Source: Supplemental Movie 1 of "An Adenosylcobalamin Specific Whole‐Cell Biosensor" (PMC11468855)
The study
The authors engineer E. coli K-12 MG1655 to display the cobalamin-binding domain of CarH on the outer membrane, fused to the carrier protein eCPX. CarH binds adenosylcobalamin (AdoB12, a form of vitamin B12) and is light sensitive. They test whether such cells can serve as a whole-cell AdoB12 sensor.

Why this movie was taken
It follows the bacteria over time under the microscope. The cells also carry an mCherry plasmid, so bacteria appear red on black. In the matching still-image assay, bacteria at OD600 0.1 in PBS stood without shaking in chamber slides at room temperature and were imaged by confocal microscopy (552 nm laser, 40x objective). Single panel; the printed clock (h:min:s) runs from about 0:35 to 3:00, with about 30 s between distinct frames (estimated from the frame count). Scale bar 72.7 µm. The caption does not give the condition; AdoB12 present without green-light illumination is likely, but this and the concentration are unsure.

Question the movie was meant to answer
How do the number, distribution and arrangement of the bacteria in the field change, if at all, over this period?

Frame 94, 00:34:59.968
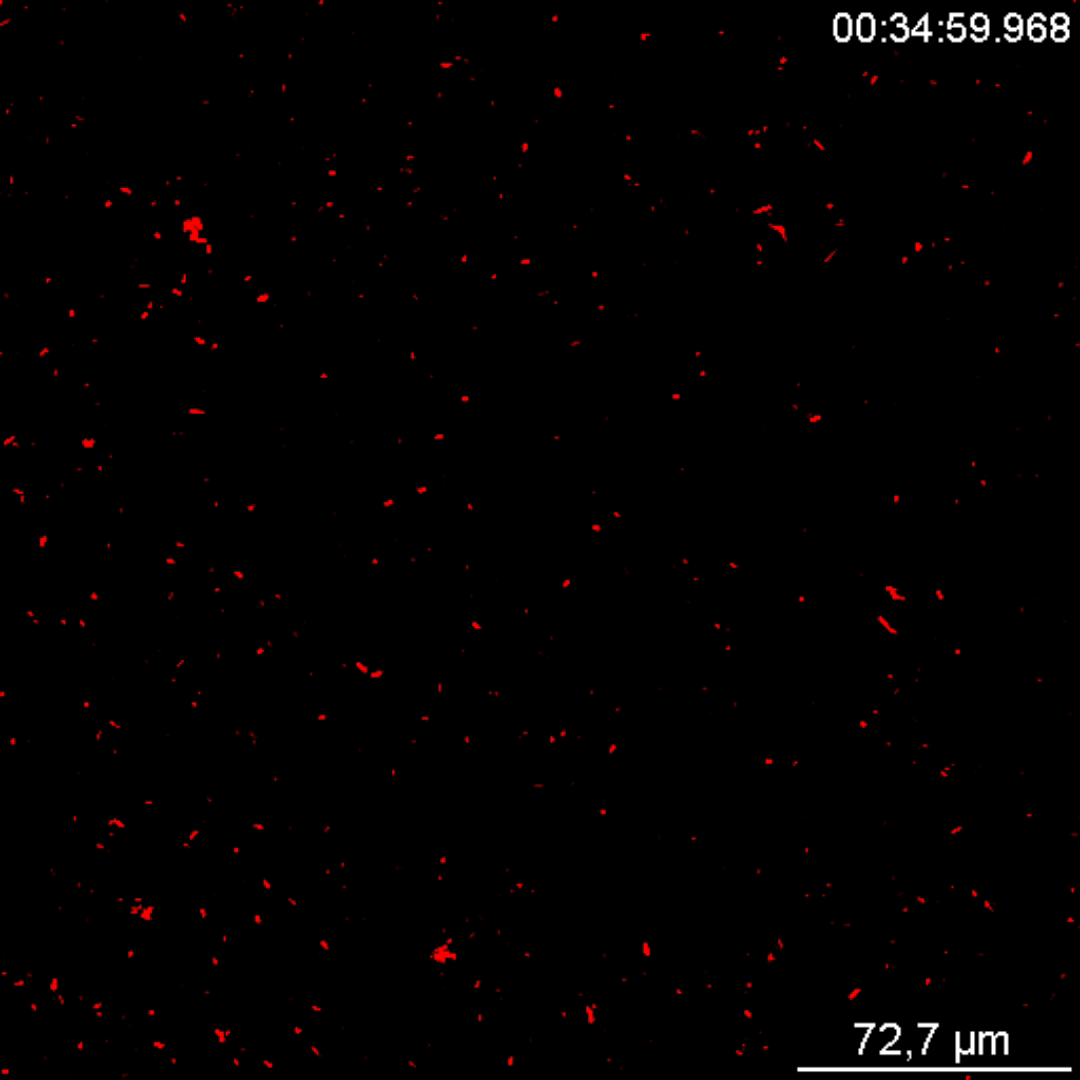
These E. coli carry the cobalamin-binding domain of CarH on their outer membrane, fused to eCPX, while mCherry fills the cytoplasm and reports where each cell is rather than whether B12 is bound. In other work, CarH domains that bind AdoB12 in the dark assemble into tetramers, and green light breaks the cobalt–carbon bond and takes them apart [PMC8221060, PMC4557120]. Cells of this kind clump in AdoB12 because domains on neighbouring cells share a tetramer [PMC11673460], so the vitamin can act as a cell-to-cell glue. The movie therefore probes whether chance contacts become lasting adhesions. In unshaken PBS growth should be minimal, so a rising count in this optical section could mean cells arriving from above, or a change in which depth is in focus, rather than dividing.

At 35 minutes the population is still mostly dispersed: single rods or short pairs, a few micrometres long, lie scattered with wide gaps. Dimmer specks are probably cells slightly out of focus or weak expressers. The two largest clumps, about 6 and 8 µm across, were not here at the start: one appeared whole at about 23–24 minutes and the other within 30 seconds at about 34.5 minutes, onto a resident pair. Their cells had therefore joined before landing. CarH-linked aggregates would do this, but clumps carried over from culture or nonspecific sticking would look the same.

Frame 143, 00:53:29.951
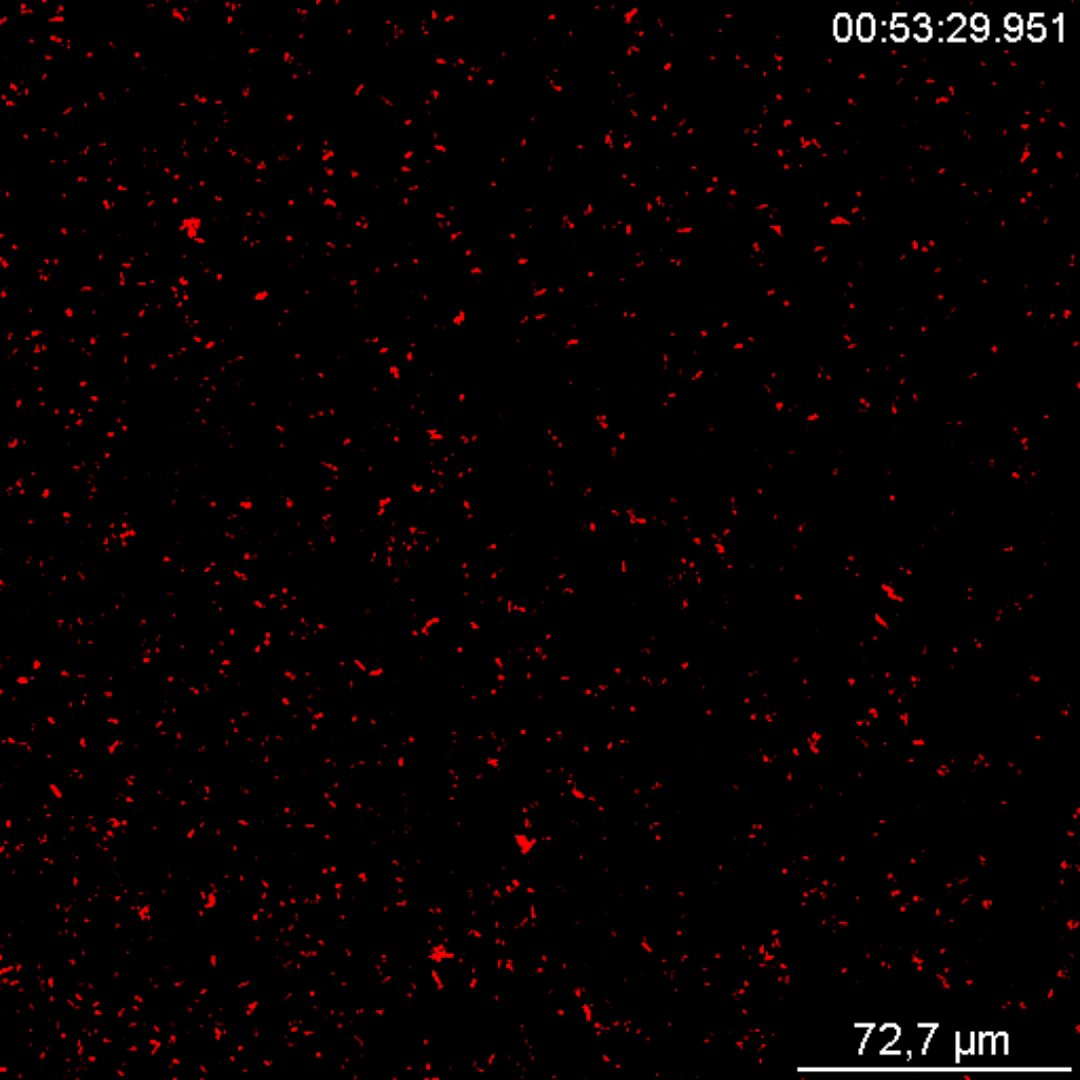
More bacteria are becoming visible in this optical section, and most of them do so slowly and in place. Their number climbs smoothly from the first minutes, reaching about three times the starting count by 53 minutes, most densely on the side that was already fuller. Division explains this poorly, since PBS offers little to grow on and newcomers appear in open gaps. Simple sinking explains it only partly: about a quarter of the new isolated cells switch on within a minute, as a landing cell should, whereas about two-thirds brighten at a fixed spot over more than four minutes. Meanwhile many cells present at 35 minutes dim or vanish where they lie. A slow change in which depth is in focus fits both trends, perhaps with tethered rods leaning into the section, so the true rate of arrival is uncertain.

Several established cells and clusters hold their positions, including the close pair of rods and two large clumps, so they are probably stuck to the glass. Those clumps do not grow. A new compact cluster appears whole at 45 minutes, then pivots for several minutes around its attachment, so it assembled above and landed by a few contacts. Apart from such clumps, cells touch no more often than random placement at this density would give, so CarH-mediated adhesion remains unproven.

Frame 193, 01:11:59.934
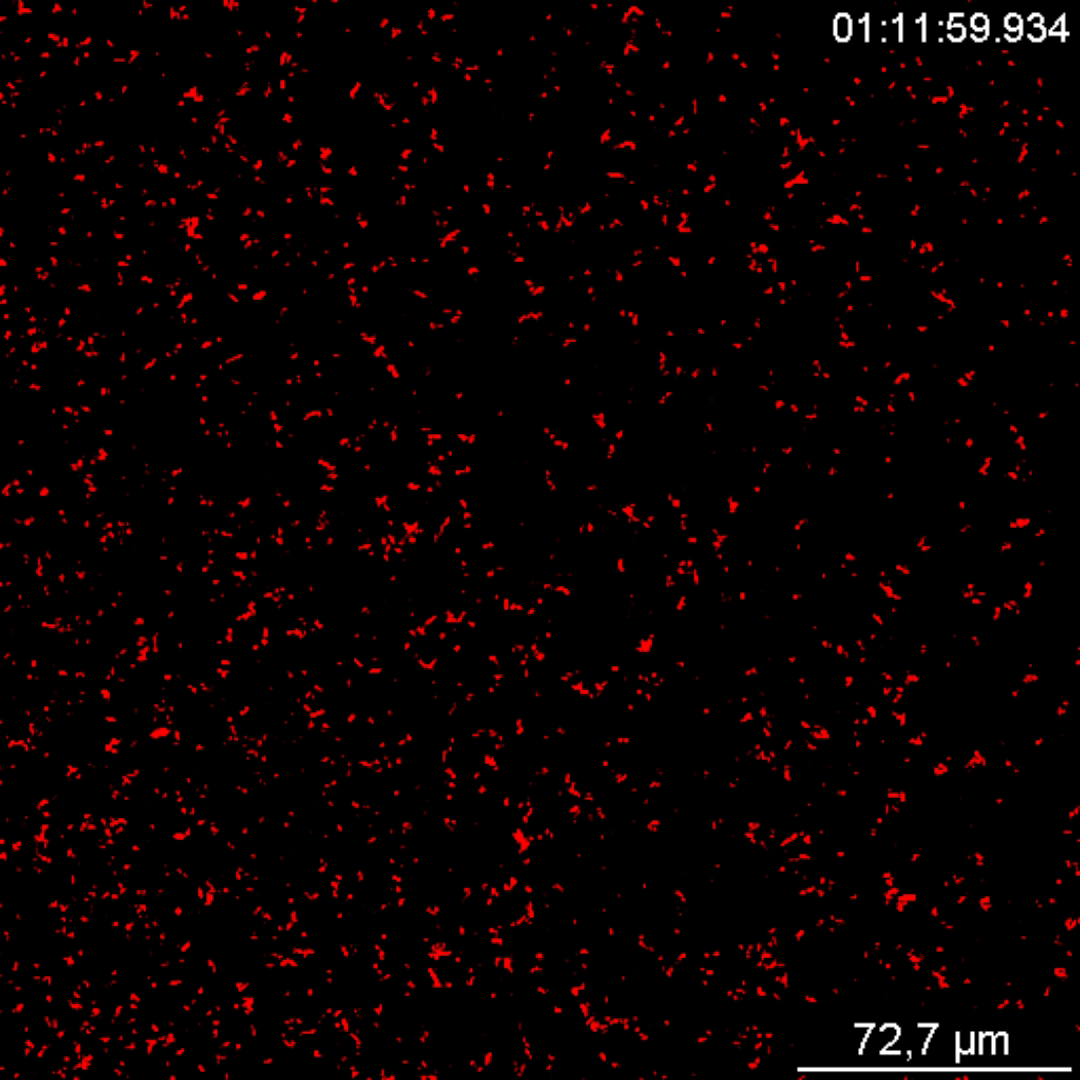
The bacteria in view become a crowded layer, and they now touch one another more often than chance predicts. Their visible area doubles over these 18 minutes while their number rises by about half, and the emptier side fills too. As before, most new isolated cells brighten slowly in place and only about a fifth appear abruptly, so a slow change of focal depth probably adds to settling. Most recognisable rods and groups keep their positions, which fits attachment to the glass. About one in six of the small isolated cells vanishes, by detaching or by leaving focus.

More cells now sit in pairs, short crooked chains and small clusters. About a fifth of them are in touching groups, against well under a tenth if cells of this number were scattered at random, so crowding alone no longer explains the grouping. Compact clusters also appear abruptly, one at about 63 minutes and another at about 70.5, which suggests aggregates that formed in suspension and sank. The older large clumps do not grow, and one looks smaller. CarH bridges could hold these contacts, but so could nonspecific stickiness, and cells that divided before the movie may still be joined.

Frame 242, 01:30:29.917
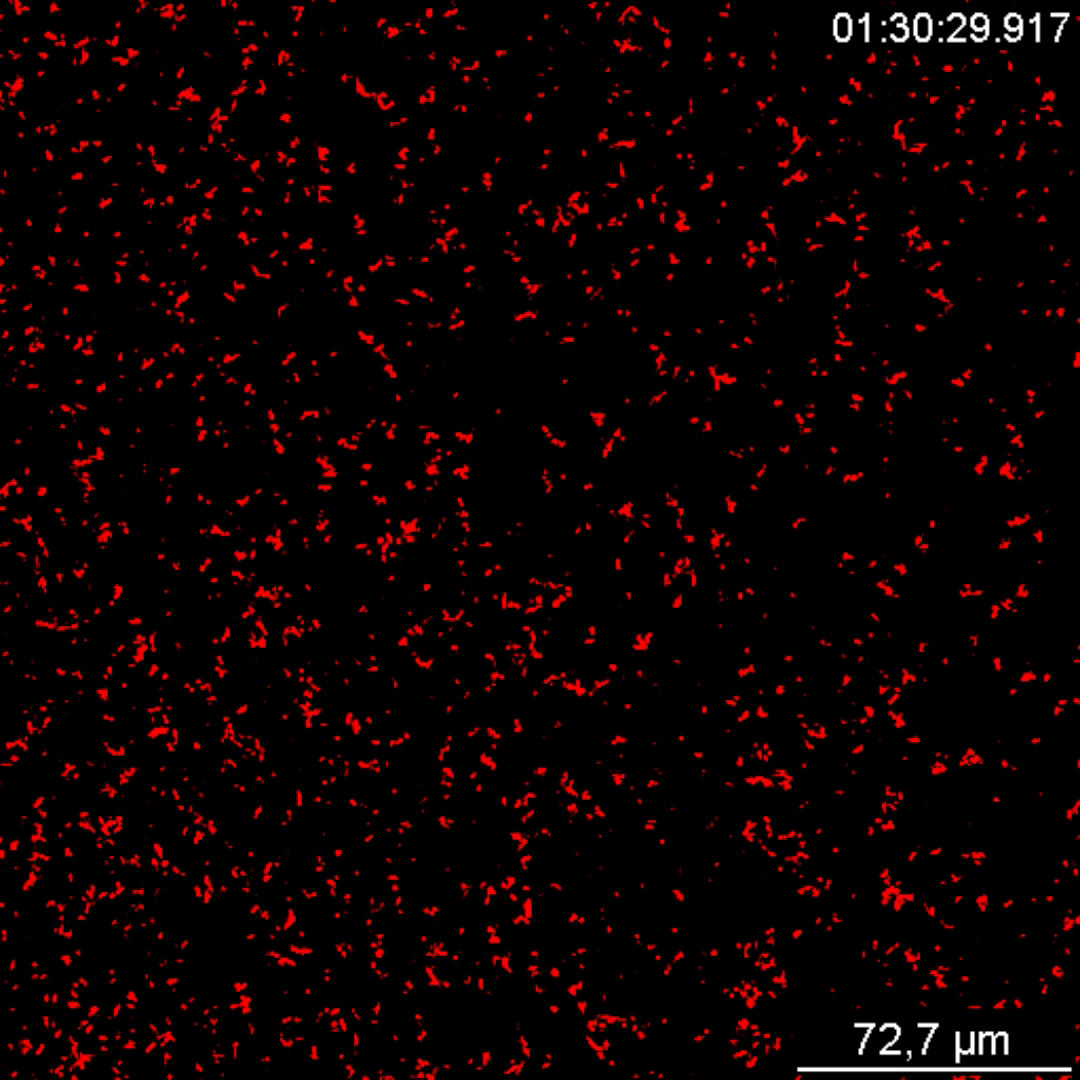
The bacterial layer now thickens mainly by filling out groups, while the number of separate objects stays flat and the visible cell area grows by about two-fifths. Part of this is still dim specks turning into bright rods in place, as cells come to rest or the focal depth changes. Among new isolated cells, however, most now appear abruptly, as true landings should. Most recognisable groups keep their positions and outlines, so this looks like deposition rather than cells migrating toward one another.

Ready-made groups land as well: about 25 multi-cell patches appear within a minute over these 18 minutes, the largest at about 76.5 minutes, and most are still there five minutes later. Pairs lengthen into crooked chains and open, branching groups, and about three cells in ten now sit in touching groups, roughly three times the share expected from random placement. These groups do not tighten into compact balls. One of the oldest large clumps thins from a dense mass at 72 minutes to a string of dimmer cells by 81–90, through loss of cells or of focus. A compact cluster that lands at 84 minutes is gone from that form three minutes later. Some contacts may therefore be weak, while lasting CarH bridges elsewhere remain possible but unproven.

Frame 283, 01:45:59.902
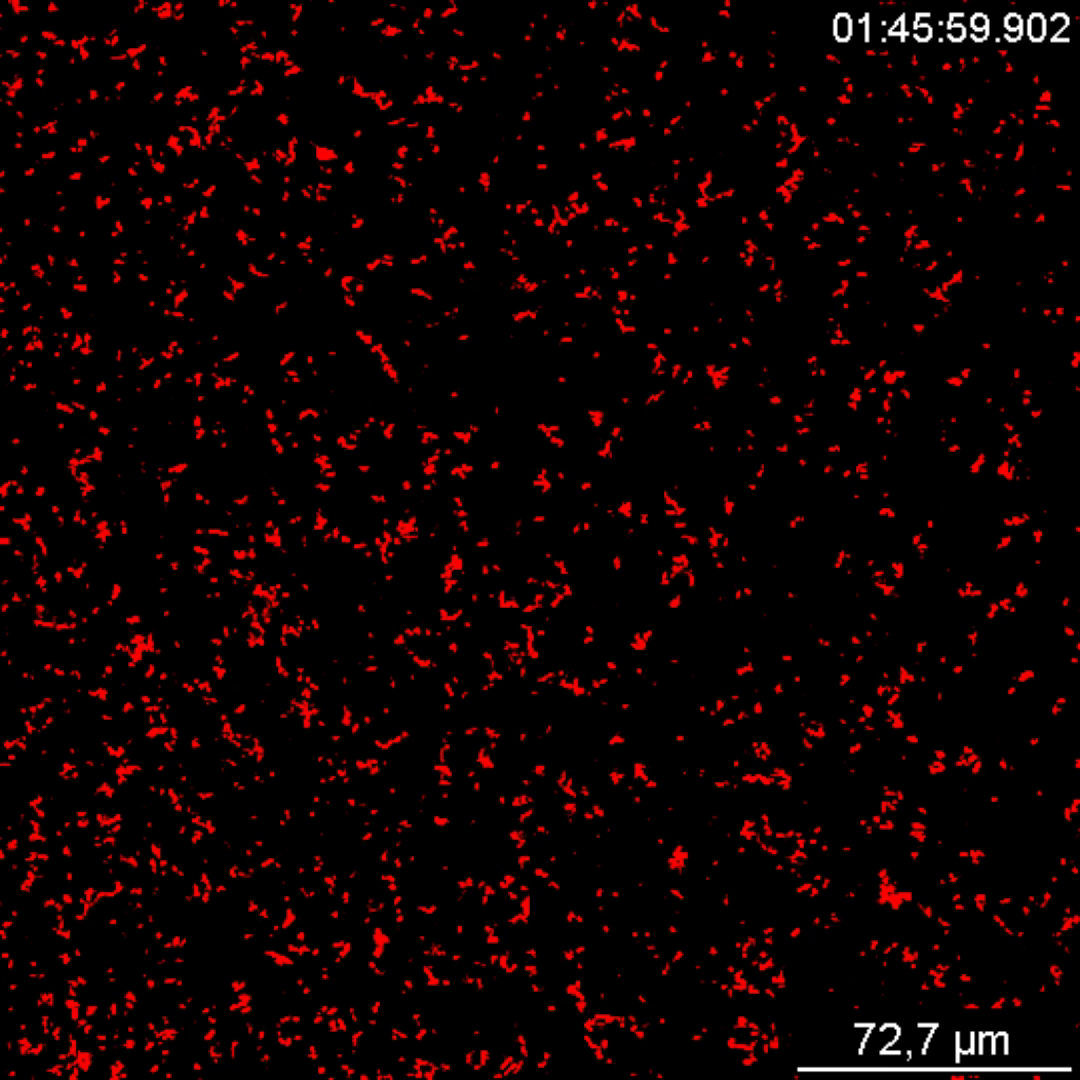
The bacteria are still being deposited, but the layer is approaching a slower phase: over these 15 minutes the overall count rises only slightly, while more cells sit in multi-cell groups. Most chains and clusters hold their places, so the glass-bound population remains largely fixed.

Growth of groups comes mainly from abrupt arrivals. A branched group appears between about 93 and 95 minutes where there were only scattered cells, and keeps its form for the next ten minutes. A compact mass roughly 8 µm long appears between about 40 and 43 minutes past the hour and remains at 106 minutes. Both probably joined in suspension, which is where CarH bridging could act, since free cells collide there and attached ones cannot.

Not all groups last. A hook-shaped cluster seen at 90 minutes has mostly gone by 106, leaving a few small cells. Adhesion is therefore uneven, and without a B12-free control, nonspecific stickiness remains an alternative to CarH.

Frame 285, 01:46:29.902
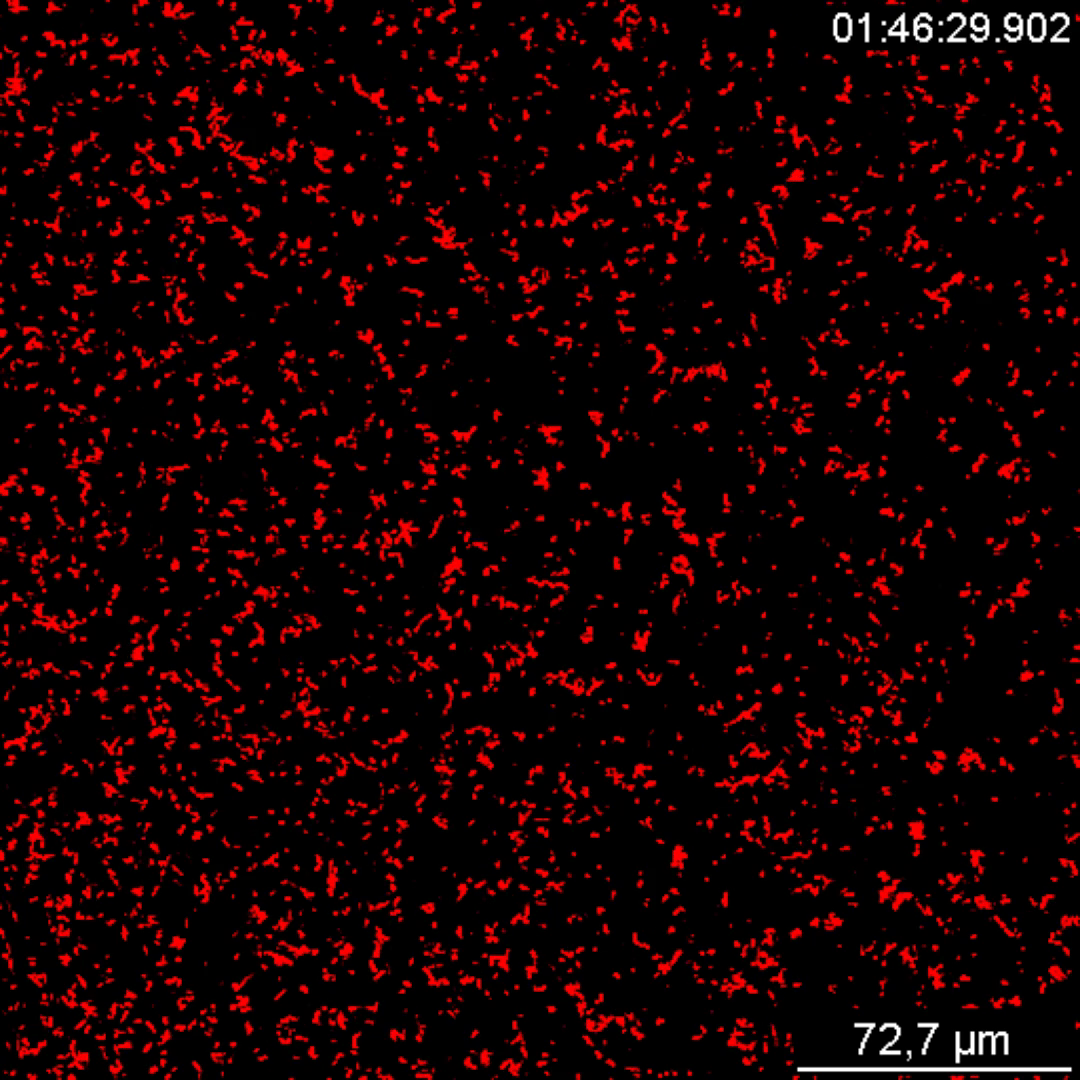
The bacteria in this optical section increase abruptly, by about half within 30 seconds, after a quarter-hour of near-steady counts. Division cannot do this: *E. coli* needs about 20 minutes even in rich medium. Steady settling is also too slow to bring so many cells down at once. The newcomers appear across the whole field, mostly as single rods and short pairs filling gaps. They are not all new: of the cells that were bright at 53 to 72 minutes and later faded from view, about two-fifths reappear at their old spots, against about one in six expected by chance. A focus shift is therefore the best explanation, bringing back cells that had stayed at the glass while the focal plane wandered off them.

More than nine-tenths of the cells and groups already visible keep their places, including the star-shaped cluster and several compact clumps, which argues against a fluid disturbance. A long crooked chain disappears and a dense clump shrinks to a few cells, probably through defocus, and large groups lose some of their area. The share of cells in touching groups barely changes, so this jump says little about CarH adhesion. The earlier count was too low, and its slowdown partly reflects which layer was in focus.

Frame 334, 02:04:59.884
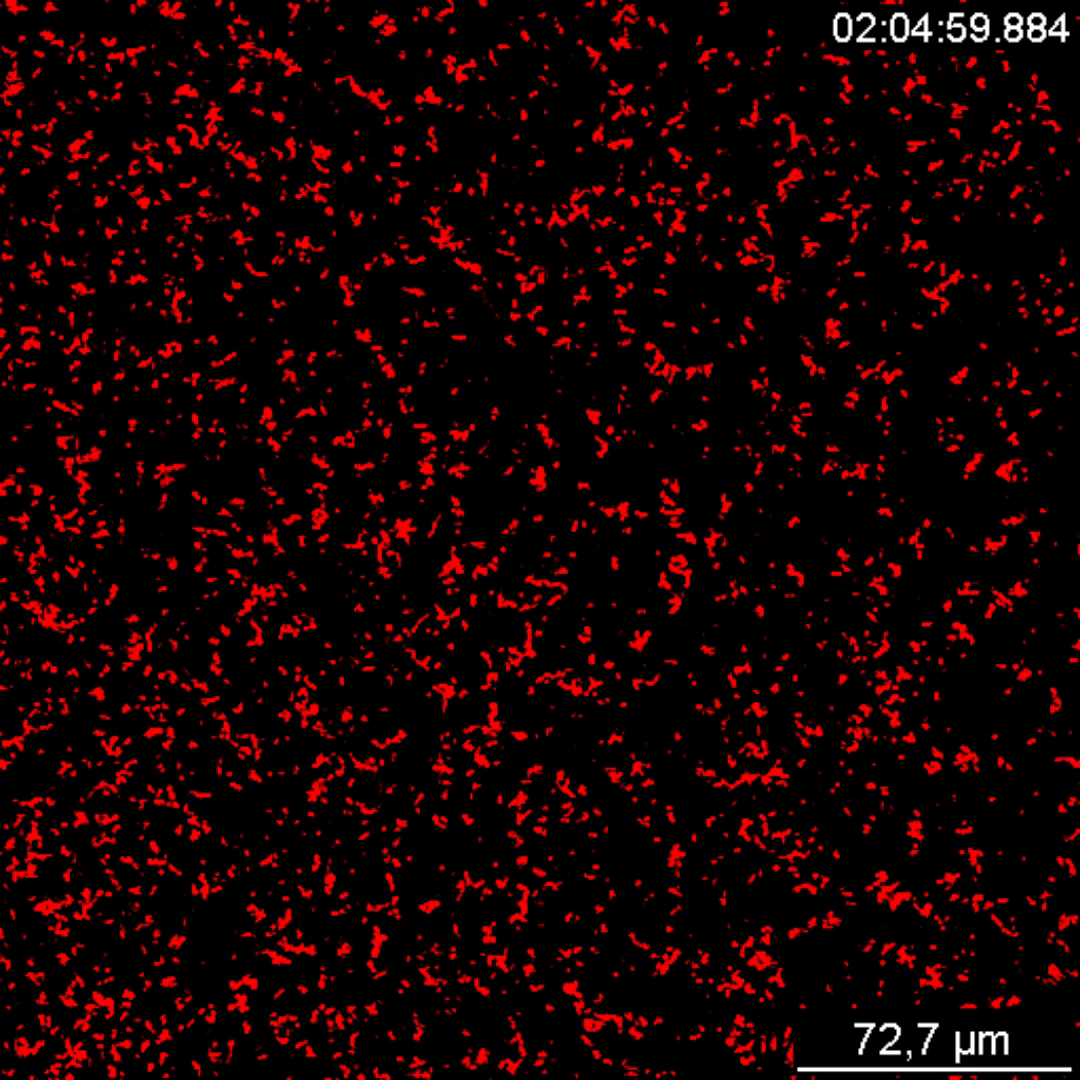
The bacteria now build larger groups without any surge in supply. Over these 18 minutes the crowd revealed by the jump persists and total cell area barely changes. Small isolated cells gradually become fewer, while clusters larger than 25 µm², about ten cells, rise from roughly 7 to 12% of the cell area. The change is gradual, and the star-shaped cluster and many other groups keep their places, so a second focus jump is unlikely.

Most isolated cells do not move: about two-thirds are still single at the same spot at the end. About a fifth vanish, twice as many as are joined in place by an added neighbour. When a single cell vanishes, a new one turns up within 4 µm somewhat more often than chance predicts, in roughly one case in eight beyond chance. Short hops to a neighbour are therefore possible but can explain only a minority; detachment, and cells or small groups landing beside fixed ones, account for more of the change.

Remodelling goes both ways: a compact clump forms among scattered cells within a few minutes, largely in one step, while a small ring opens into a curved group and a straight chain breaks up. CarH bridging could hold the growing groups, but nonspecific stickiness would do the same.

